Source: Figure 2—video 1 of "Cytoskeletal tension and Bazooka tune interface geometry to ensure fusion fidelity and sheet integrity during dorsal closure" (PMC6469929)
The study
In dorsal closure, the right and left flanks of the embryonic epidermis, separated by the amnioserosa, meet and fuse at the dorsal midline. The authors use live confocal imaging and genetic perturbations to ask how the flanks are matched and how a continuous sheet is made.

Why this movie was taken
It is part of the basic description of the contacts between the flanks in embryos without a perturbation. ECadherin GFP, expressed from the ubi promoter in all cells, marks cell-cell junctions (white on black). The paper uses a dorsal-up view throughout, anterior left; the upper and lower flanks are the embryo's right and left. Dorsal most epidermal (DME) cells form the leading edge of each flank. Single panel; close-up movies of this kind are described as projections of 7–8 confocal slices. The printed clock runs from 0.0 to 42.0 min; many file frames are repeats. Yellow arrowheads, added by the authors, point to interfaces of interest. Scale bar 20 µm.

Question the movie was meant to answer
What are the shape and arrangement of the junctions between DME cells of the two flanks, and do they change over time?

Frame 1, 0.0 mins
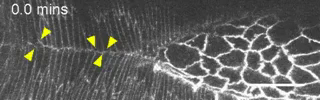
The embryo is part-way through dorsal closure, with its anterior end already zipped shut and the rest still open. ECadherin, the adhesion molecule of adherens junctions, outlines two tissues: epidermal flanks of narrow cells elongated dorsoventrally, seen as closely spaced parallel junctions, and the amnioserosa between them, a sheet of large, irregular polygonal cells. In other work, closure is driven by amnioserosa contraction, tension in an actomyosin cable along the DME leading edge, and zippering at the corners (canthi) of the opening, where DME protrusions reach across and help match partners from the same segment.

Here the two leading edges converge at the anterior canthus, where ECadherin is bright, probably because junctions of converging epidermis and tucked-under amnioserosa are crowded together. Anterior to it, DME cells of the two flanks share a thin, continuous ECadherin seam, so adhesive contact exists along the midline. The seam is not perfectly straight; it bends at the anterior arrowheads.

The question is how each DME cell meets its opposite neighbours: one to one, or offset so that it touches two, and whether those junctions are later remodelled. The arrowheads pick out such interfaces, but a single frame cannot say whether they are stable.

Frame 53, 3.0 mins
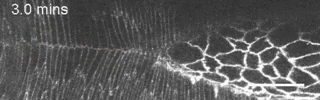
The joined DME cells are straightening their shared midline junction within minutes of observation, so this ECadherin contact is being remodelled after it forms. At the more posterior arrowheads, the interfaces that dipped flatten between about 1 and 2.4 min into a nearly straight seam, where opposite cells meet end to end. The sharper anterior bend persists longer and softens only by 3.0 min.

Probably tension along the seam, from actomyosin retained from the leading edges, pulls slack or tilted interfaces taut; small unequal pulls by the two flanks evening out could do the same. ECadherin alone does not report tension, and part of the change could come from slight shifts in focus. The seam stays continuous throughout, so the cells adjust its shape without visibly losing adhesion.

I cannot yet tell whether any DME cell has exchanged its opposite partner. The opening is closing at the same time: about 15 µm behind the canthus, the left leading edge comes roughly 2 µm nearer the line of the seam in 3 min. The reshaping therefore happens while the flanks are still being drawn together.

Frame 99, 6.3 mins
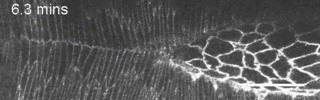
The DME cells begin to dome against one another along their shared seam, which is no longer quite straight. The ECadherin line is still fairly flat at 3.0 min, develops a small peak and oblique step between about 4.2 and 4.5 min, and carries shallow kinks by 6.3 min where lateral junctions meet it. These bends are only a fraction of a micrometre high and do not yet stay on the same cells for long, so most interfaces are still close to end-to-end.

Lateral junctions probably pull on the seam's vertices unevenly, tilting the short interfaces between them, while tension along the seam resists. If opposite cells are offset, the kinks would mark alternating vertices from the two flanks, but I cannot pair all the cells confidently. A focus change may exaggerate them. The seam stays continuous, and I see no definite partner exchange.

The joined epidermis also slides anteriorly, by about 4 µm since 0 min toward the head but only about 1 µm near the canthus, so the DME cells are being stretched along the body axis. Anterior epidermal spreading during head involution, coordinated with sealing in other work (PMC7665897), is a likely pull. At the canthus, the nearest large amnioserosa cell shrinks markedly as the flanks draw together, by contraction, tucking under or both.

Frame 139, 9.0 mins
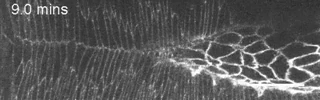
Individual amnioserosa cells are contracting behind the anterior canthus, each on its own schedule. One cell near the left flank steadily loses apical area until its bounding junctions nearly meet by 9.0 min, and a small star-shaped cell nearer the right flank also collapses. Their ECadherin junctions are wrinkled or crowded, as expected if the apical surface shrinks faster than junction membrane is removed, while a kinked junction between larger neighbours straightens, probably because the shrinking cells pull on it. In other work, amnioserosa cells contract in actomyosin pulses, and some are extruded. Here the shrinkage shows little rebound, but I cannot yet tell a lasting contraction from the start of extrusion.

Closure proceeds with it: the large cell that filled the canthus is lost from view, and the left leading edge about 15 µm farther back comes another 1–1.5 µm nearer the seam line between 6.3 and 9.0 min. Disappearance of that cell could be contraction or tucking under the epidermis; ECadherin cannot separate them.

The DME seam remains continuous and keeps changing shape: fine scallops are clear around 7.2–8.1 min, with left-flank cell ends domed toward the right flank. Its anterior stretch then flattens, leaving an oblique step by 9.0 min, with no clear partner exchange.

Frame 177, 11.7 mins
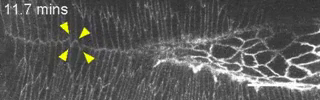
A DME cell of the left flank is pushing or being drawn between two cells of the right flank, so the shared ECadherin seam becomes locally interlocked. At 9.0 min its end is broad and blunt, beside an oblique step. The step steepens by 9.9 min, and from 10.2 to 10.8 min the end narrows into a wedge, which persists to 11.7 min as a rounded tip with two sloping sides. The arrowheads bracket these interfaces. This is the clearest evidence so far for offset contact: each side of the tip seems to meet a different opposite cell, although faint junctions leave the pairing tentative.

Probably tension in the right-flank lateral junction at the apex, or shortening of the cell's blunt end, draws out the wedge; active protrusion is also possible, but ECadherin cannot distinguish these. Such interlocking would lengthen adhesive contact between the flanks. Neighbouring cells form shallower scallops.

This remodelling occurs well behind the zipper while the opening closes quickly: about 15 µm posterior to the original canthus, the left leading edge's distance from the seam line falls from about 8 to 5.5 µm, and the amnioserosa cells between the two edges become thin slits.

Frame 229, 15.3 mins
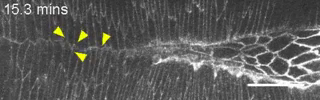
The interlocked DME cells extend and sharpen their contact rather than undoing it. The left-flank cell's ECadherin outline is sharpest at about 12.9 min and broader at 13.5, but its end still projects toward the right flank at 14.1 and 15.0 min. Beside it, from 14.1 min, the seam descends in steep zigzags where right-flank ends dip toward the left flank, and by 15.3 min this has become an oblique run with small bright vertices. Just posterior, a seam that was nearly flat bows toward the right flank after 14 min. Bends now stay on the same cells for several minutes, unlike the fleeting kinks of the first 8 min. The cells are probably shortening and lengthening small interfaces between offset vertices under pulls from both sides. That could allow partner exchange, but dim junctions in the trough, perhaps partly out of focus, prevent me from confirming one or judging seam continuity there.

Around the amnioserosa, the right leading edge, now clearly in view, moves toward the midline and the nearest large amnioserosa cell flattens dorsoventrally, its borders fading, as expected if it is contracting or being tucked under. About 15 µm behind the original canthus the two edges run nearly parallel, about 8 µm apart, and crowded ECadherin replaces clear amnioserosa outlines there.

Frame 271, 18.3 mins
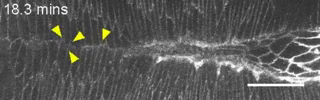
The joined DME cells keep one short stretch of their shared junction straight while its anterior neighbour stays interlocked. Posterior to the interlocked cells, the slightly scalloped ECadherin seam flattens from about 16.8 min and by 17.7–18.3 min is a straight, continuous line spanning several cell ends, an end-to-end arrangement. It turns sharply into a left-flank lateral junction, next to the steep step. Probably tension along these short interfaces aligns their vertices, while unequal pulls from the two flanks keep the step oblique.

At the step, ECadherin fades into a dim gap bracketed by the arrowheads at 17.7–18.3 min. Lateral junctions there dim too, so a groove dipping out of focus is likelier than lost adhesion, though reduced ECadherin remains possible. Partner exchange is still unproven.

The opening keeps closing. The closest large amnioserosa cell narrows from a lens to a slit, and those behind it flatten; some 24 µm behind the original canthus the leading edges approach from about 13 to 9.5 µm apart. Anteriorly the flanks run nearly parallel over crowded ECadherin, consistent with contraction and tucking under, which hides whether DME cells have joined beneath or above it.

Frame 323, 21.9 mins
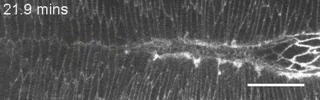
The joined DME cells bend the stretch that was straight at 18.3 min, so an end-to-end contact is becoming scalloped. ECadherin stays nearly flat there until about 19.5 min, when a short piece at its posterior end rises toward the right flank, where the arrowheads now point. By 20.7 min the line has broken into shallow arches that persist to 21.9 min, ending in a step down toward the left flank. Several peaks seem to meet right-flank lateral junctions and the dips left-flank ones, as expected if offset cells pull alternating vertices in opposite directions, though this pairing is tentative.

At the earlier interlocked site, ECadherin is visible again by 18.9–19.5 min, favouring a focus change over lost adhesion, and the left-flank peak with its neighbouring trough is still there on the same cells. This contact has therefore kept its interlocked shape for about 10 min. I still see no definite partner exchange.

Between the flanks, the slit-like amnioserosa cell disappears by about 20.1 min into diffuse ECadherin, consistent with contraction and tucking under, and its posterior neighbours flatten in turn, so the front of clearly outlined amnioserosa retreats rapidly toward the posterior.

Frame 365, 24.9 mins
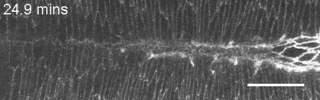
The flanks are drawing together over a contracting amnioserosa, whose cells are squeezed mainly across the embryo rather than along it. The two leading edges move inward at the posterior opening, and the largest clear amnioserosa cell there loses much of its dorsoventral height while keeping most of its length. A small neighbour beside the left flank closes to a slit, and the dim cells at the anterior tip shrink into diffuse ECadherin by 24.9 min. The decline is gradual, without clear rebound, so I favour sustained contraction plus tucking under the converging epidermis, although flanks pulled by their actomyosin cables could also compress these cells.

Behind the zipper, the DME cells keep their arches: the stretch that bent by 20.7 min is still scalloped at 23.7 and 24.9 min, with the step at its posterior end, and the older interlocked contact beside it forms a steep peak and trough at 23.1–24.3 min. The bends are about twice as high as in the first 8 min, so the seam is settling into an interlocked shape rather than returning to a straight line. Partner exchange remains unproven. The flanks' ECadherin-rich edges stay separated by a dim trough beyond the seam, so apposition there is outpacing visible joining.

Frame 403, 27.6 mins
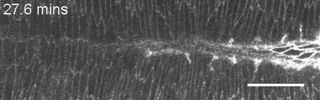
The amnioserosa cells keep contracting across the embryo, and the flanks close in over them. The largest clear cell flattens progressively from a tall polygon to a thin lens by 27.6 min. It keeps its anterior-posterior length and its main junctional contacts, and its neighbours thin in parallel. Their ECadherin junctions stay sharp and swing toward the midline axis, so the tissue narrows by cell shape change rather than visible neighbour exchange, as found across many embryos in other work (PMC10775355). Such coordinated flattening probably combines the cells' own contraction with compression by the converging leading edges.

Just anterior to these cells, the dim trough between the flanks narrows to crowded, nearly parallel ECadherin strands. Apposition is therefore advancing, but I cannot tell whether those strands are new DME-DME junctions or buried amnioserosa borders. Short ECadherin-rich lateral junctions persist along both leading edges and move inward with them.

The older DME seam is fainter but keeps its kinks on the same cells. Its cells continue to slide anteriorly, fastest toward the head, and the part of the epidermis just anterior to the original canthus has lengthened along the body axis by roughly 40% since 0 min. DME cells are thus widening while they interlock, probably under the pull of anterior epidermal spreading.

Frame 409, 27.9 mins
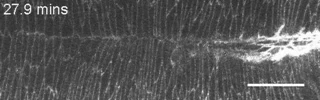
The DME cells have probably joined along more of the midline than I could see before. The view was repositioned about 15 µm posteriorly and refocused within this 18-second step: flank landmarks, such as a kinked left-flank junction, shift together, far too fast for closure. ECadherin now forms a thin, nearly continuous seam with small scallops and kinks, reaching into what looked like diffuse signal at 27.6 min. Some joining was therefore hidden by the earlier focus, under or over crowded amnioserosa signal.

Between the flanks beyond this seam, some of the crowded strands now resolve into narrow slits bounded by bright junctions. They are therefore probably flattened amnioserosa cells being enclosed, rather than new DME-DME contacts. Broad ECadherin-rich bands flank them, as expected where leading edges crowd over amnioserosa. The two most anterior lens-shaped cells remain within the field, but their sharp borders are replaced by one dim trough, while their posterior neighbours are still outlined. The refocusing onto the more superficial seam probably accounts for this; it shows neither collapse nor extrusion. Partner exchange cannot be judged across this jump.

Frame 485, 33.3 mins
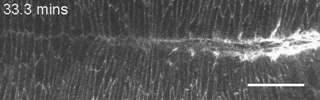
The converging flanks keep squeezing the amnioserosa at the posterior end of the seam, mostly before about 30.6 min. The left leading edge moves toward the right one, and an enclosed cell beside it narrows from a wedge to a slit. Thin ECadherin-bounded spaces persist to 33.3 min, so the flanks are close there but probably not yet joined across their whole faces. Contraction, tucking under and compression by the leading edges all remain possible.

Bright strands and short lateral spurs appear farther anteriorly between 30.6 and 31.5 min. Several spurs lie where fainter ones were visible at 27.9 min, and both flanks brighten together, so a focus shift is likelier than sudden ECadherin recruitment. They may be leading-edge or buried amnioserosa junctions beneath the seam.

More anteriorly, a stretch of DME seam that stays nearly flat until about 32.7 min bends into peaks and troughs by 33.3 min, while ECadherin remains largely continuous. One peak meets a right-flank lateral junction and the trough beside it a left-flank one, as expected when offset cells pull vertices alternately to either side. End-to-end contacts are thus again giving way to an interlocked outline; partner exchange is still unproven.

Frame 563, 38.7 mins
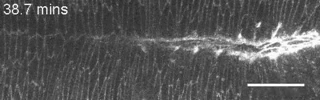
The right leading edge pinches inward at one point over the enclosed amnioserosa, so the flanks draw together unevenly here. From about 35.1 min the edge sinks toward the left flank, and by 36.9–37.8 min it forms a notch that persists to 38.7 min. Several ECadherin-bounded slits converge on it, and a right-flank lateral junction ends there. Probably a contracting or sinking amnioserosa cell pulls through this shared vertex; an adhesive link forming across the midline could also draw the edge in, but I see no definite new DME-DME junction.

Just anterior, the dim space opens into a clearer lens rather than closing, perhaps because the pinch distorts it or its borders come into focus. An ECadherin spot brightens from about 35.1 min along the same right-flank junction line, possibly a loaded vertex, though a focus change could also reveal it.

In the older seam, the kinks that formed by 33.3 min stay on the same cells: the flanking interfaces are clearly oblique by 35–36 min, with an alternating peak and trough, and remain so at 38.7 min although the signal is dimmer. This stretch has therefore changed from end-to-end to interlocked and held that shape for about 5 min; partner exchange still cannot be judged.

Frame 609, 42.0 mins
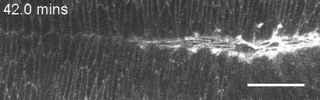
The enclosed amnioserosa cells are being partitioned and squeezed unevenly as the flanks crowd over them. Anterior to the pinch, the elongated dim space becomes a shorter, rounded lens by 42.0 min. From about 40.2 min a smooth, ECadherin-rich border runs from a right-flank spur to the notch, and strands close off its anterior end. It is probably one amnioserosa cell whose outline has come into focus. Its straight border suggests tension toward the pinch, which persists.

Posterior to the notch, slits nearest the left flank merge into bright ECadherin by about 40.8 min, while one near the right flank widens slightly. This fits local contraction or tucking under, not uniform closure. The longest right-flank spur also shortens, perhaps a lateral junction pulled in or tilting out of the projection.

Thin slits also resolve farther anteriorly, so enclosed amnioserosa probably remains there. The older DME seam, though dim, keeps the peak and troughs that formed around 33 min, with the peak still meeting a right-flank lateral junction at 42.0 min. The movie thus supports seam stretches that pass from nearly flat, end-to-end contact to a lasting interlocked outline between probably offset cells, but not a proven partner exchange.

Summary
Dorsal closure joins the epidermal flanks as the amnioserosa shrinks between them. In other work, amnioserosa contraction, leading-edge actomyosin tension and zippering drive this. ECadherin shows a continuous DME seam anteriorly at 0 min and large polygonal amnioserosa cells posteriorly. For about 8 min the seam between the opposed DME cells is nearly flat, with small bends that do not last. From about 10 min a left-flank cell wedges between right-flank cells, and the peak and trough made there persist. A neighbouring stretch, straight at 17.7–18.3 min, becomes arched by 20.7 and stays so. Another stretch, flat until about 32.7 min, folds by 33.3 and remains folded at 42.

Meanwhile the flanks converge throughout, fastest in the first 15–20 min, and amnioserosa cells contract, flatten across the embryo and are covered. The joined epidermis slides anteriorly, faster toward the head, so DME cells are also stretched along the body axis. After the view shifts and refocuses at 27.9 min, narrow slits remain between the flanks, and the right leading edge pinches inward by about 37 min. Contact therefore precedes the final junction shape, while amnioserosa is probably still enclosed farther back.

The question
Largely answered for shape. DME junctions begin as nearly flat, end-to-end interfaces and change, in different stretches at different times, into oblique steps, arches and wedges that interlock the flanks. Bends roughly double in height, from about 0.15 to 0.3–0.4 µm (root mean square), in stretches followed with their cells. Before about 9 min they do not stay on the same cells for 6 min; afterwards they largely do. Compare 3.0 with 12.9 and 23.1 min, 18.3 with 21.9, and 32.7 with 36.0.

Peaks meeting right-flank lateral junctions and troughs meeting left-flank ones suggest that many cells are offset, each touching two opposites. Individual interfaces still flex, and some of the finer bending may reflect focus. Faint lateral junctions and the jump at 27.9 min leave exact pairing and partner exchange unresolved.

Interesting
1. Seam stretches go from nearly flat to lastingly interlocked. Tension along the seam, from a retained leading-edge cable, could first hold it straight and then fall, letting lateral junctions draw out alternating vertices. I am confident of the shape change, less so of the cause. Imaging actin and myosin with ECadherin at higher z resolution, and cutting seam and lateral interfaces by laser before and after folding, would test it.

2. ECadherin-bounded slits persist between nearly apposed flanks from 27.9 to 42.0 min. They could be amnioserosa cells enclosed before being removed or internalised, so apposition outpaces fusion. I am moderately sure. An amnioserosa-specific membrane marker, with cross-sections over a longer movie, would establish their identity and fate.

3. The joined epidermis slides anteriorly at about 0.8 µm/min toward the head but 0.2–0.3 µm/min near the original canthus over the first 27.6 min, so it stretches along the body axis. Head involution, coordinated with sealing (PMC7665897), could pull it, and the stretch might help flatten or reshape the seam. I am confident of the gradient, not of its source. Ablating epidermis between the head and the seam would test it.

